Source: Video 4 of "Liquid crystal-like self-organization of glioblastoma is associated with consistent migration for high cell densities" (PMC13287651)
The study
The authors use live imaging of four human glioblastoma lines (LN229, U138 and the patient-derived GBM4 and GBM10) to ask how cell density, cell division and cell arrangement relate to migration.

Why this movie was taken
It belongs to the cell exclusion assay. 50,000 cells were seeded inside a confining ring in a 12-well plate; after 24 h, at confluence, the ring was removed and the layer edge was filmed. Most likely untreated LN229 cells. File numbering is inconsistent, so another line (GBM10) or mitomycin C-treated LN229 (division blocked) cannot be fully excluded. Single panel, phase contrast in greyscale, no fluorescent marker; the plain grey area is cell-free. Images were taken every 5 min for 60 h, but the file has 267 frames and no clock, so the time per frame is unsure. No scale bar; the original field is about 1.2 × 0.9 mm.

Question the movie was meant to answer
What do the cell layer, its edge and the individual cells do after the ring is removed, and how are the cells arranged over time?

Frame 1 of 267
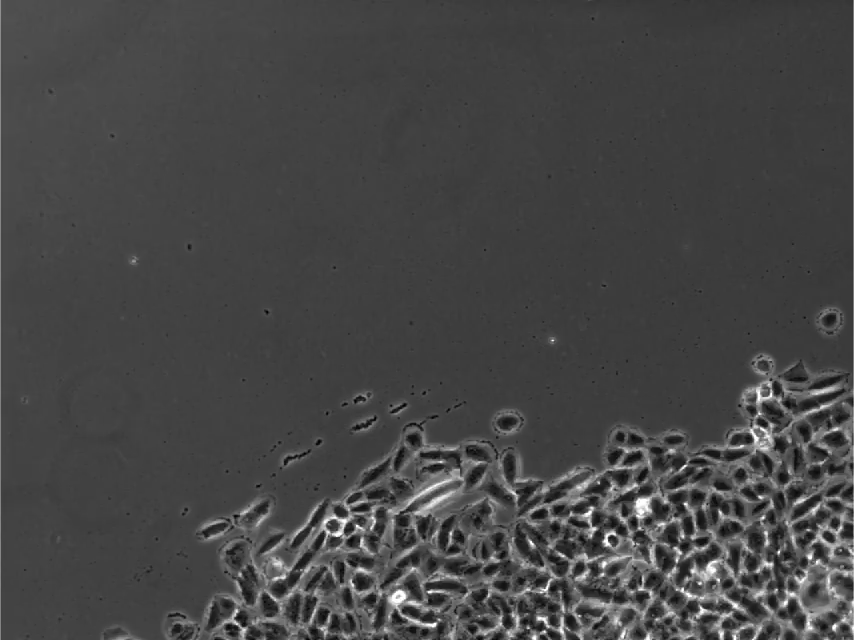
This is a sheet of glioblastoma cells, most likely LN229, that has just lost its confining wall. Each cell can crawl by pushing out an actin-driven lamellipodium, gripping the substrate through integrin adhesions and contracting its rear. Glioma cells generally hold on to their neighbours less firmly than epithelial cells do, so they may advance as a loose stream or as single cells. In a crowd, contact limits where each cell can protrude, while elongated cells tend to pack side by side, like the molecules of a liquid crystal. Removing the ring gives the margin free space without deliberately wounding it, and tests how crowding, division and alignment shape the spread.

At present the system is packed and has barely begun to spread. Interior cells are small, polygonal or short spindles, touching on all sides, with only small patches sharing an orientation. Several margin cells lie lengthwise along the edge, probably because the ring wall guided them, and few show a broad protrusion into the open area. A few isolated cells with thin spread skirts sit just outside. The dark streaks parallel to the margin are probably residue left at the ring. Scattered bright, rounded cells could be dividing, dying or poorly attached; one frame cannot tell.

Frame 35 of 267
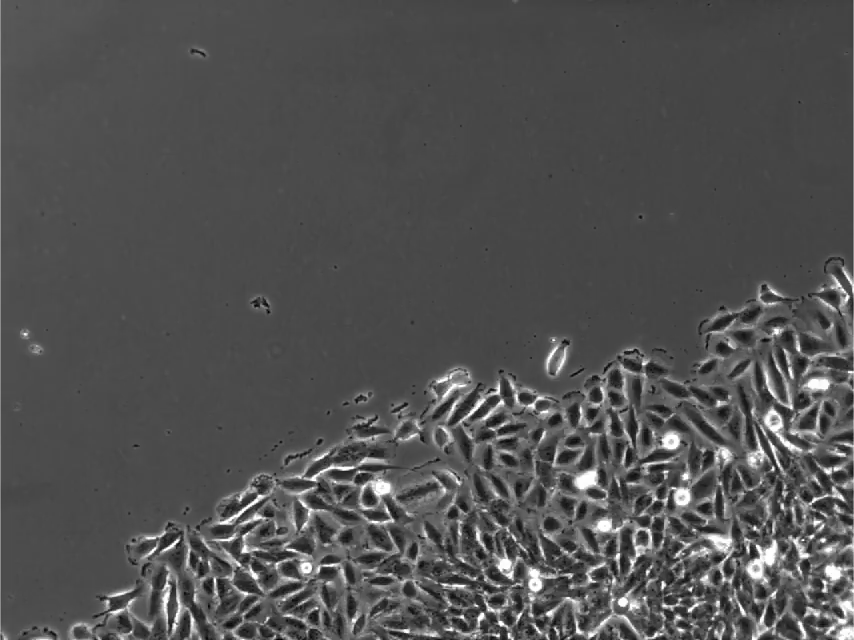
The layer has begun to spread as a mostly connected sheet. Its margin has moved roughly 100 µm along much of its length and the central bay has filled in, so the front is smoother. Early on, margin cells put out fan-shaped lamellipodia with dark, ruffled rims facing the open area, probably because contact blocks Rac- and Arp2/3-driven protrusion everywhere else. Some cells that lay along the edge have given way to cells pointing outward.

Behind the front, cells have spread and lengthened, and near the leading bulge neighbouring spindles now share an orientation, while deeper cells stay small and packed. Crowding is thus relieved from the edge inward. Few cells escape: one spindle separates late, while outlying cells are mostly caught up by the sheet.

More rounded, bright cells appear, at changing positions and some as pairs. This favours mitosis over fixed debris, and makes mitomycin C treatment less likely, though some may be dying.

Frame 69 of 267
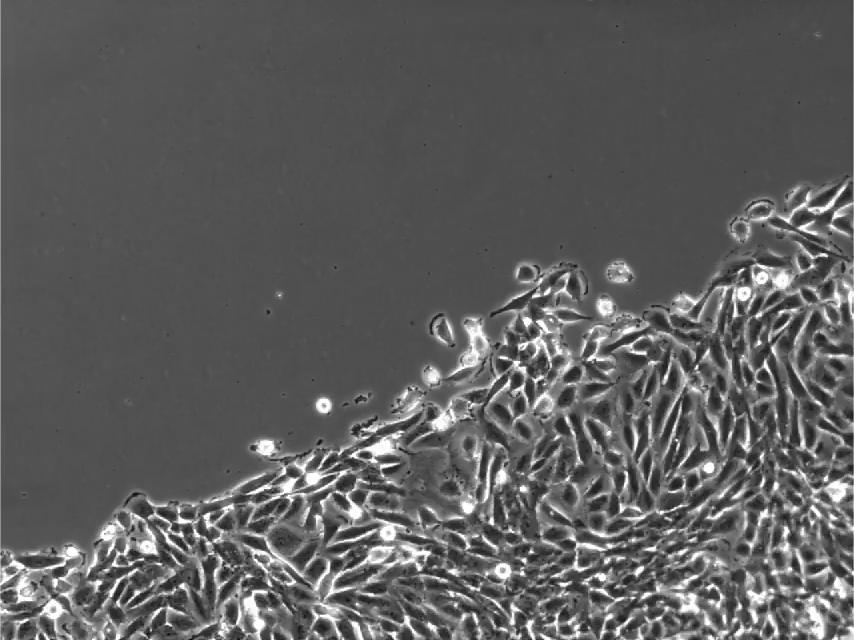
The layer keeps spreading, but its front now splits into fast and slow stretches. The central bulge and the far flank gain roughly another 100–170 µm. Between the bulge and the near flank the margin hardly moves, and spindle cells there line up along the edge beside persisting residue. This reverses the outward turn noted earlier, but only locally. The residue may obstruct adhesion, or side-by-side packing may point the cells' crawling along the margin rather than out of it.

Behind the advancing stretches, the small aligned patches have grown into streams many cells long. Spindles point roughly toward the free edge there, while a deeper band runs more nearly parallel to it, and the two bend into each other. Crowded elongated cells probably steer one another by contact, as in a nematic liquid crystal, with outward flow helping to stretch them.

At the bulge, several compact cells with ruffled lamellipodia now sit just ahead of the sheet, suggesting looser cohesion, though none has gone far. Transient bright rounding continues inside, consistent with ongoing division.

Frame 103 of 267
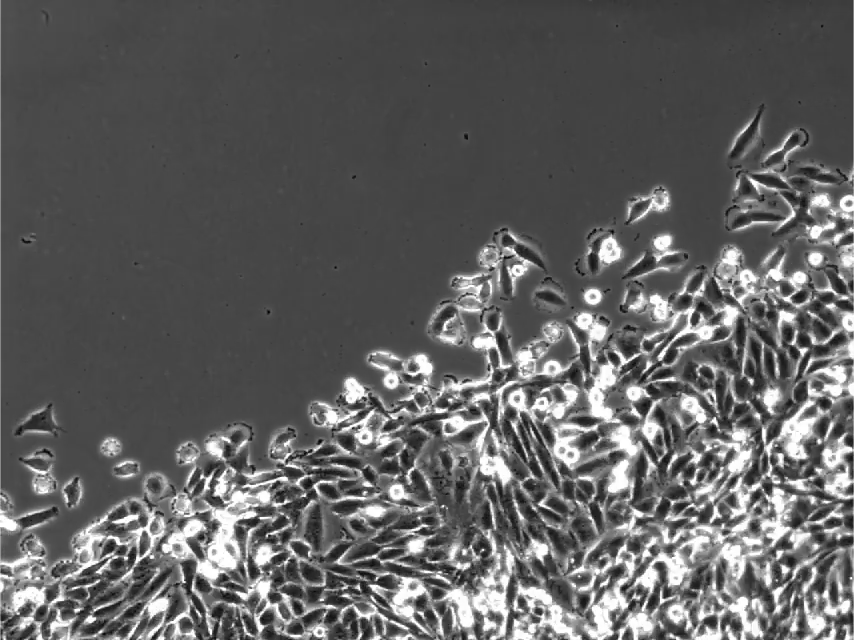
The spread changes mode: the sheet's front loosens and individual cells now carry the outward advance. The former bulge has broken into compact cells and short spindles with ruffled lamellipodia, while the connected margin behind it stalls or falls back. More individuals lie beyond both flanks, including the slow near flank, some roughly 150–200 µm ahead. Weak cell–cell adhesion and protrusion into free space probably favour this dispersal. One leading spindle crawls well out, then stalls and slips back slightly as others approach, so escape is not steadily directed.

Where the bulge came apart, spindles on the connected margin first lined up along it, perhaps under tension, with outward-pointing cells behind; that band later partly broke up. Interior streams persist but keep splitting and reorienting, so order stays local. A very large, flat cell among them barely moves.

Bright rounded cells, some paired, rise sharply, especially deep inside. Division probably contributes, but clusters could also be dying or squeezed out by crowding.

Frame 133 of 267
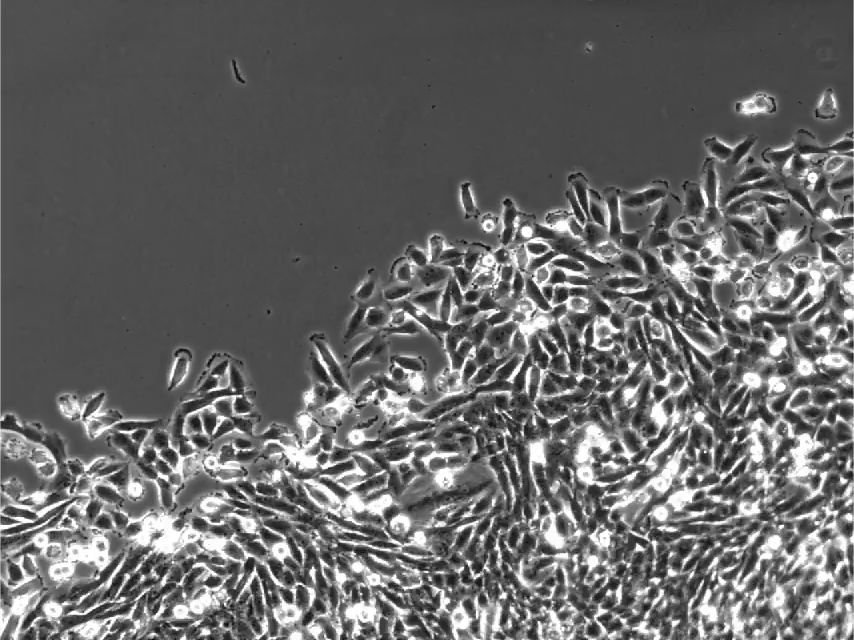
The sheet catches up with its scattered pioneers, so the dispersal noted earlier looks more like a temporary phase than a lasting switch to single-cell migration. The pioneers gain little ground, while cells crowd in behind and between them and move the connected margin of the central front roughly 150–200 µm outward. Small cell-free pockets remain where the groups merged, and the near flank advances in clumps. Push from behind, new cells and contact limiting backward protrusion may all contribute.

The foremost spindle on the far flank stalls and seems to branch, but the branch is a smaller cell stuck to it, which crawls away. The spindle itself then rounds up and becomes a tight doublet, so this leader enters mitosis and gives up its crawling. Rounded cells become somewhat fewer while spread cells fill the front, which supports division and respreading for many, though some may have died or detached.

Deeper, spindles pack into longer streams. One sweeps along the near flank, meets an outward-pointing column and presses around the large flat cell, which becomes elongated; on the column's other side, spindles curve around clustered rounded cells. Alignment dips and recovers rather than building steadily, and it remains regional, with bends resembling nematic defects.

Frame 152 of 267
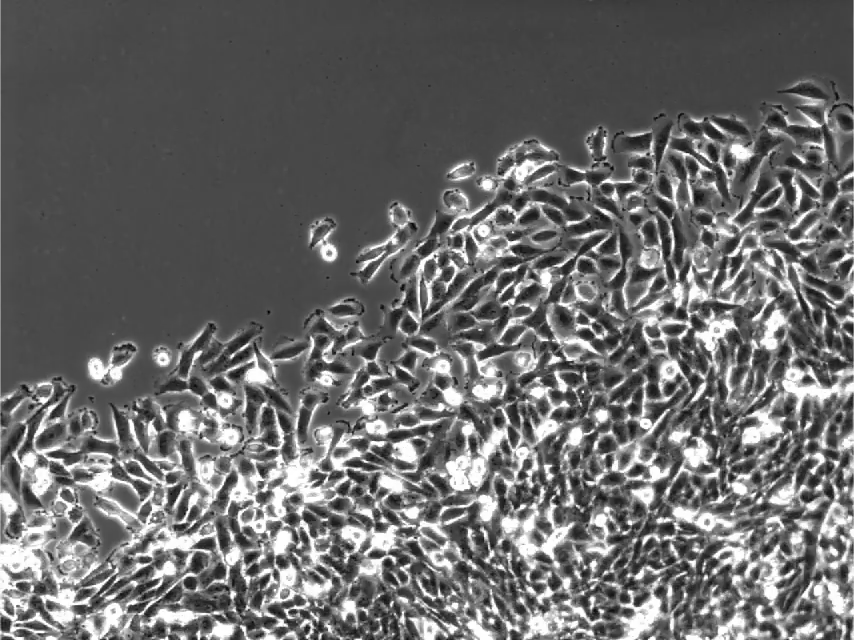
The sheet keeps advancing as one loose front, and it now straightens. The margin gains roughly 40–80 µm along much of its length and most in the notch between near flank and centre, where cells crawl in from both sides and close most of the pockets. Cells still detach briefly, but they stay close, some beside rounded pairs that suggest division at the very edge.

The large flat cell, probably polyploid, enters mitosis: it retracts within two frames, leaving a bare patch, and becomes a very large round cell. It stays round for about five frames, longer than most isolated cells dividing at the front, which would fit a spindle that needs extra time to attach many chromosomes. It then breaks up into a cluster of several small round bodies. Multipolar mitosis would fit, as in other glioblastoma cultures, although fragmentation by death cannot be excluded, and nothing yet shows whether the bodies have separated completely.

Around it, the long stream and the outward column break into shorter, compact cells with only patchy alignment, so the order seen there was temporary. Rounding, division and fresh crowding probably disrupt side-by-side packing faster than contact guidance restores it.

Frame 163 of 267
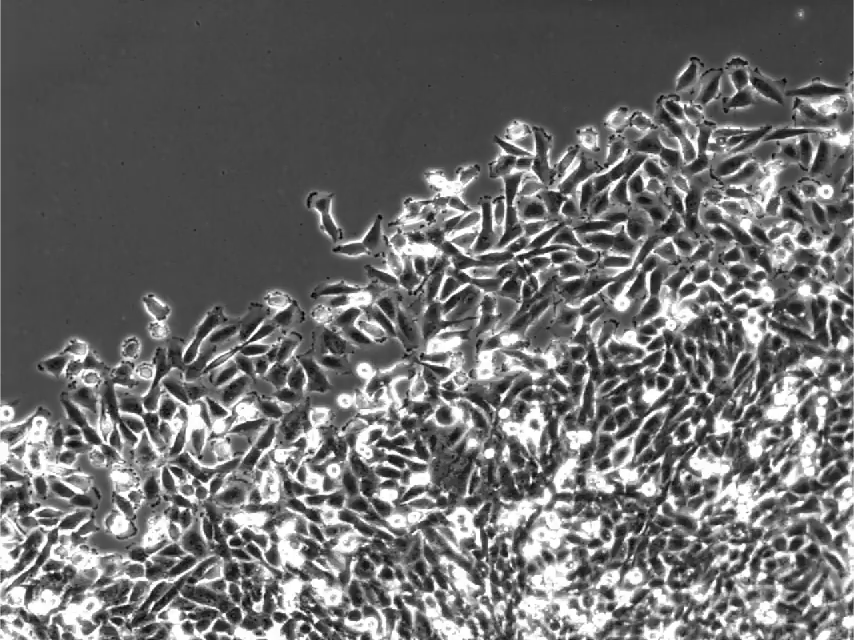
The front keeps advancing as loose clumps, by roughly 25–45 µm on the near flank and 35–65 µm on the far flank, where ruffled cells now lead. At the central tip, the rounded cell beside the pioneer divides: it becomes a tight doublet, then two spread cells beside the first, so one leader is briefly a group of three. Two of them, probably the daughters, then lie end to end as a dumbbell that barely moves outward, while the third joins cells from the margin in a chain back to the sheet.

Behind the former notch, a cell-free seam opens between the front cells and the packed interior and then partly fills, while the near-flank pocket persists. Front cells probably pull away faster than those behind can follow, showing how weakly cohesion couples them.

The cluster of small round bodies settles into one ruffling mass, and a very large, flat, granular cell spreads out at the same spot, with short spindles beside it pointing toward it. The multipolar division was therefore probably not completed: cytokinesis failed or the daughters merged again, as seen after multipolar mitosis in other human cells (PMC3071733). Elsewhere, parallel packing remains patchy, with streams in several directions.

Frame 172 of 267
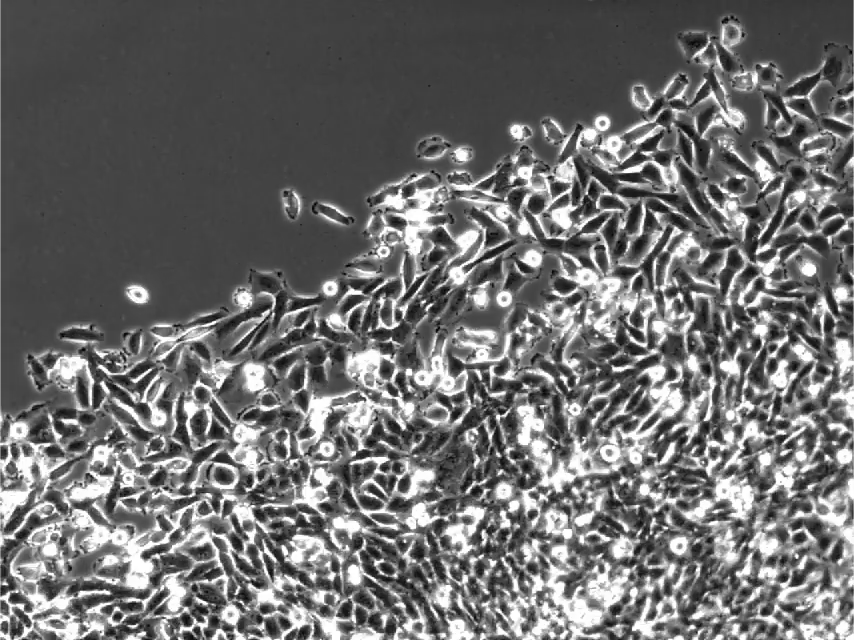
The front's advance becomes uneven. The far flank gains about 25–55 µm, led by loose ruffled cells with outward-pointing spindles behind them. The near flank almost stalls over part of its length, and several of its margin spindles, which had pointed outward, turn to lie along the edge. Crawling there is probably redirected along the margin, or edge tension stretches the cells; either would reduce outward gain.

The central leaders' chain to the sheet breaks as the rear cell rejoins the margin. The dumbbell then parts into two separate small cells with no rounded stage. They are probably the sisters from the recent division, which stayed attached end to end after respreading and only now let go of each other. On the near flank, a lone spindle has just rounded up, entering mitosis or detaching.

Behind the front, the seam persists as gaps that shift position, so cohesion remains weak. The very large granular cell holds its place among spindles as a single flat cell, in keeping with failed cytokinesis.

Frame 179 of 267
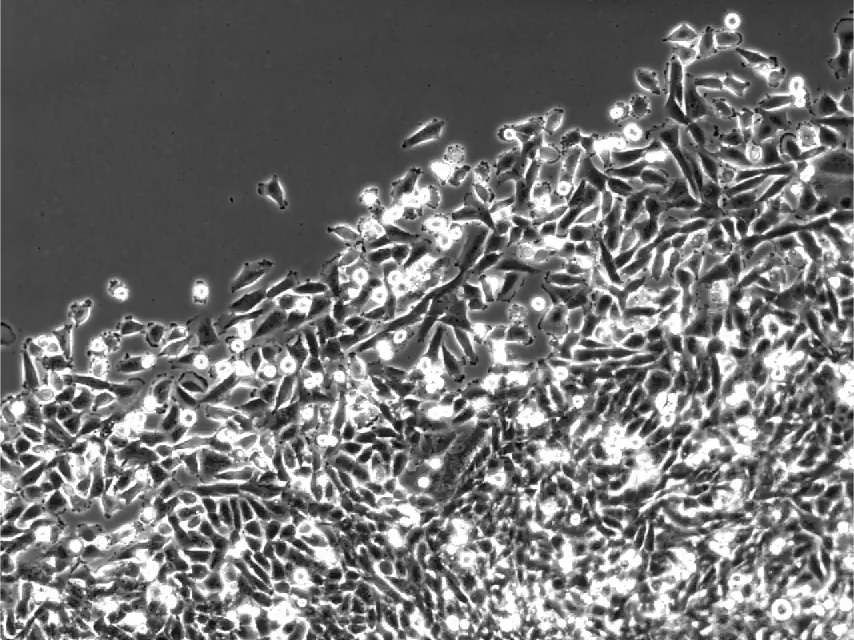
The front gains little overall: the near flank moves about 20–40 µm in places, while the centre and far flank mostly hold. Behind the central front, spindles line up into an oblique stream, and a fan of cells beside it stretches back into the cell-free seam. Cells thus seem to protrude into any open space, not only outward, which weakens my suggestion that contact blocks backward crawling here. Such backward crawling may also cost the front some of its advance.

The lone rounded cell on the near flank becomes a two-lobed doublet that begins to ruffle, so mitosis now looks more likely than detachment. Of the two central pioneers, one appears to shorten and rejoin the margin. The other compacts, then respreads without a visible division, gaining only about 30 µm, so escape still lacks persistence.

The very large granular cell remains undivided in appearance and elongates alongside its neighbours, probably squeezed or guided by them.

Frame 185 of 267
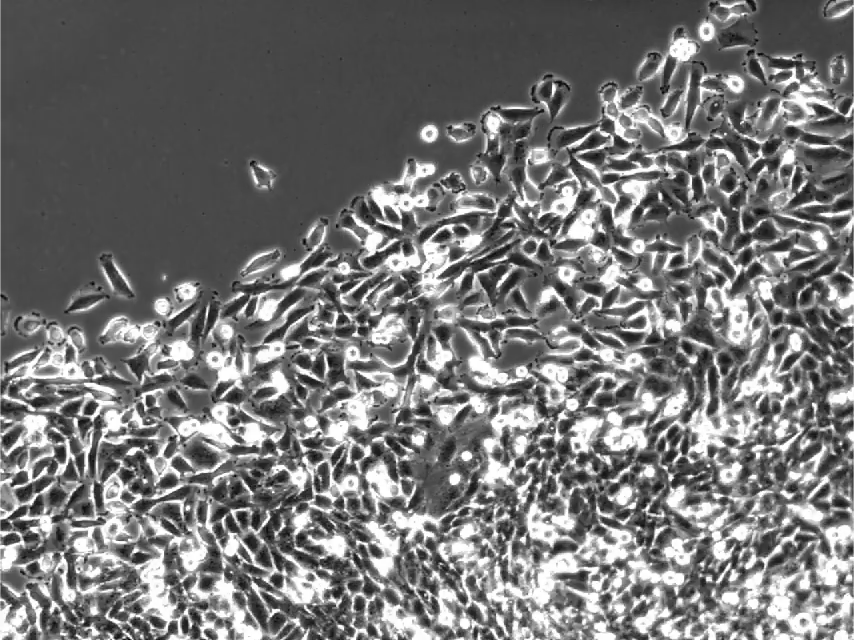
The front barely advances overall, gaining about 20–40 µm only in places, while cells behind it keep changing partners. The oblique central stream splits: its outer part stays aligned, but its inner end swings round into a thin column across the cell-free seam. The fan disperses, and spreading cells cut the seam into pockets without closing it. Weak cohesion probably lets contact guidance form and break bundles this quickly, so alignment remains local.

On the near flank, the ruffling doublet elongates with a dark, spread outer part and a still bright inner part, then becomes one long spindle shape. Two daughters cannot be told apart in it yet, so mitosis stays likely rather than proven. A second spindle beside it comes from the margin. A spindle just ahead of the central margin rounds up brightly within one frame beside a ruffled cell, probably entering division. The remaining pioneer repeatedly changes shape but shifts only about 30 µm.

The very large granular cell stays flat and apparently undivided, shifting slightly together with small round bodies that may sit on top of it.

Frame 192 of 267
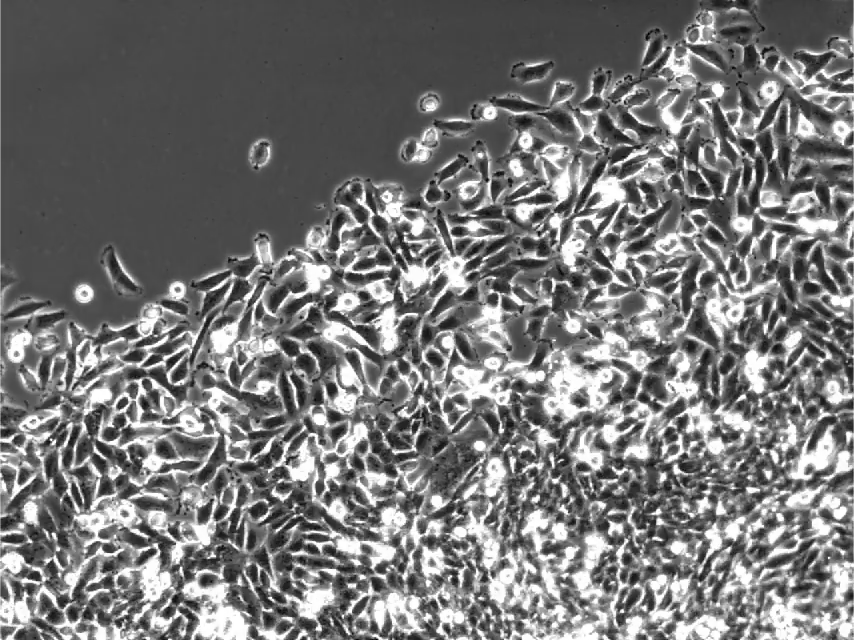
Division now visibly adds cells at the front. The bright round cell ahead of the central margin becomes a tight doublet, stretches into a dumbbell and splits into two bodies about 45 µm apart, one moving outward and the other back toward the sheet. This confirms the suspected mitosis there and argues further against mitomycin C. On the near flank, the long spindle that respread from the doublet develops an oblique boundary across its middle, so it is probably two daughters lying end to end. The spindle beside it rounds up quickly, probably entering division too.

The front itself gains only about 10–30 µm along most of its length, while the pioneer moves about 30 µm and compacts again.

Behind the front, the column across the seam disperses, and cells spreading in from several sides shrink the gap to small pockets. The oblique stream breaks into short spindles, some fanning around rounded cells. Deeper in the near flank, spindles come to radiate around a common centre, resembling a nematic defect. The very large granular cell exposes less flat area as neighbours crowd or cover it; no division is visible.

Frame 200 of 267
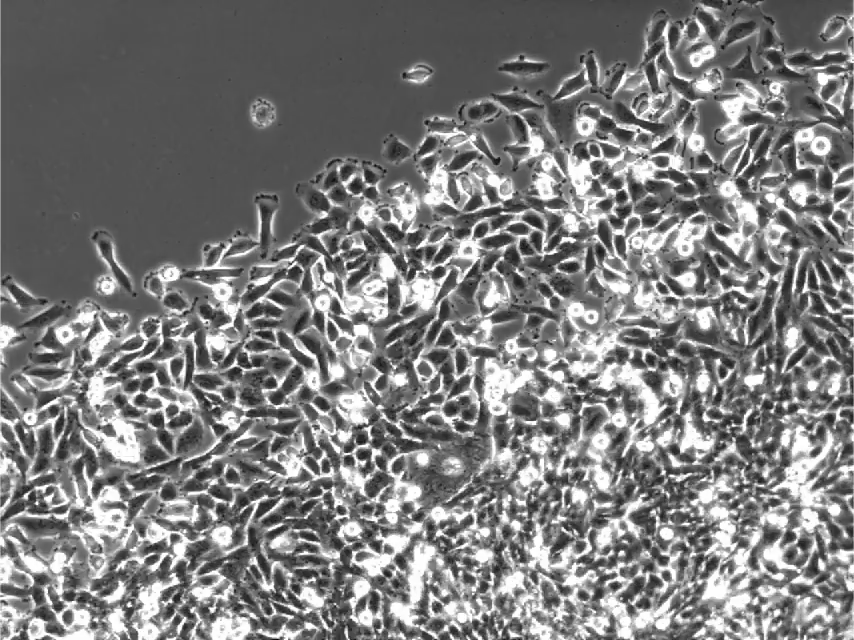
Both kinds of advance, lone crawling and sheet spreading, contribute at once now. The pioneer flattens, ruffles around its whole rim and still crawls outward about 50–60 µm, its longest recent run, so these cells can move steadily for a while without a lasting front-rear shape. The outer daughter of the recent division gains about 45 µm while still compact; its sister stays small and bright among cells at the margin, then stretches into a short oval, so the two respread at the sheet and ahead of it alike. The near-flank rounded cell becomes a doublet, favouring mitosis, though its daughters' fates are unclear. Beside it, the end-to-end pair narrows at its waist as its outer member pushes outward. Nearby, a margin cell stretches into a column with a fan-shaped lamellipodium while its rear stays at the sheet. The central margin swells forward as a compact, ruffle-edged clump, by about 30–50 µm.

Behind it, spindles give way in places to polygonal cells, probably through crowding. The seam pocket widens, then mostly fills, and the radial array loosens but persists. The very large granular cell is again broadly exposed, supporting neighbours covering it rather than shrinkage.

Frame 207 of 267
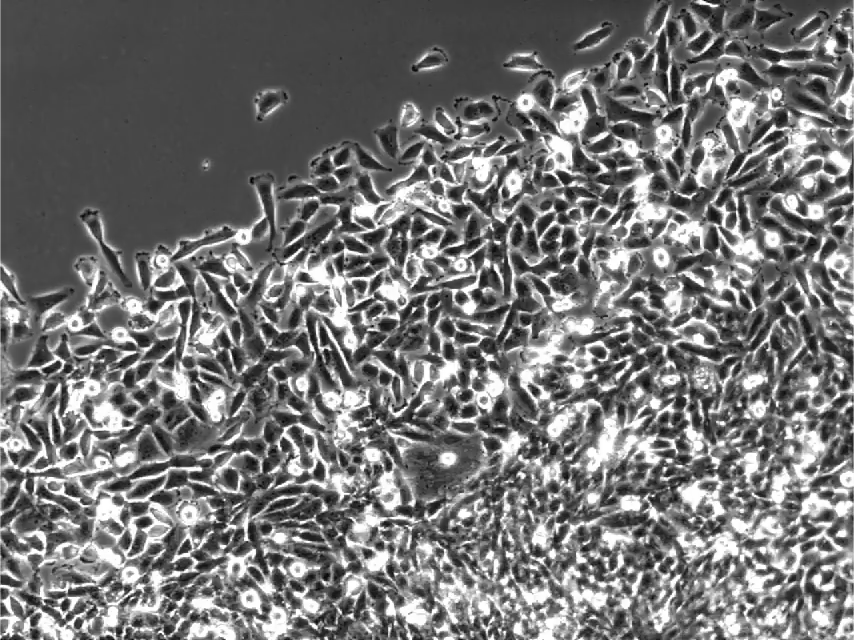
The crowd behind the front now packs the central seam almost shut. Spindles first turn from an arc along the front into steeper, outward-running bundles beside the gap, then give way to short, polygonal cells filling much of the area. Arrival of cells from several sides probably removes the room needed to stay elongated, so the alignment is lost as quickly as it formed.

The front gains only about 20–30 µm in most places. On the near flank, two columns push their fan-shaped tips outward by roughly 25–30 µm. One is the end-to-end pair, whose inner member still reaches the margin and whose waist grows thinner; the other keeps a long tail in the sheet. Protrusion at the tip thus outruns release from the cells and substrate behind. Ahead of the central margin, the outer daughter of the earlier division elongates into a spindle. The pioneer nearly stalls at about 20 µm, repeatedly changing shape, so its earlier run did not last.

The very large granular cell is partly hidden, then broadly exposed again and still undivided, further supporting transient covering by neighbours.

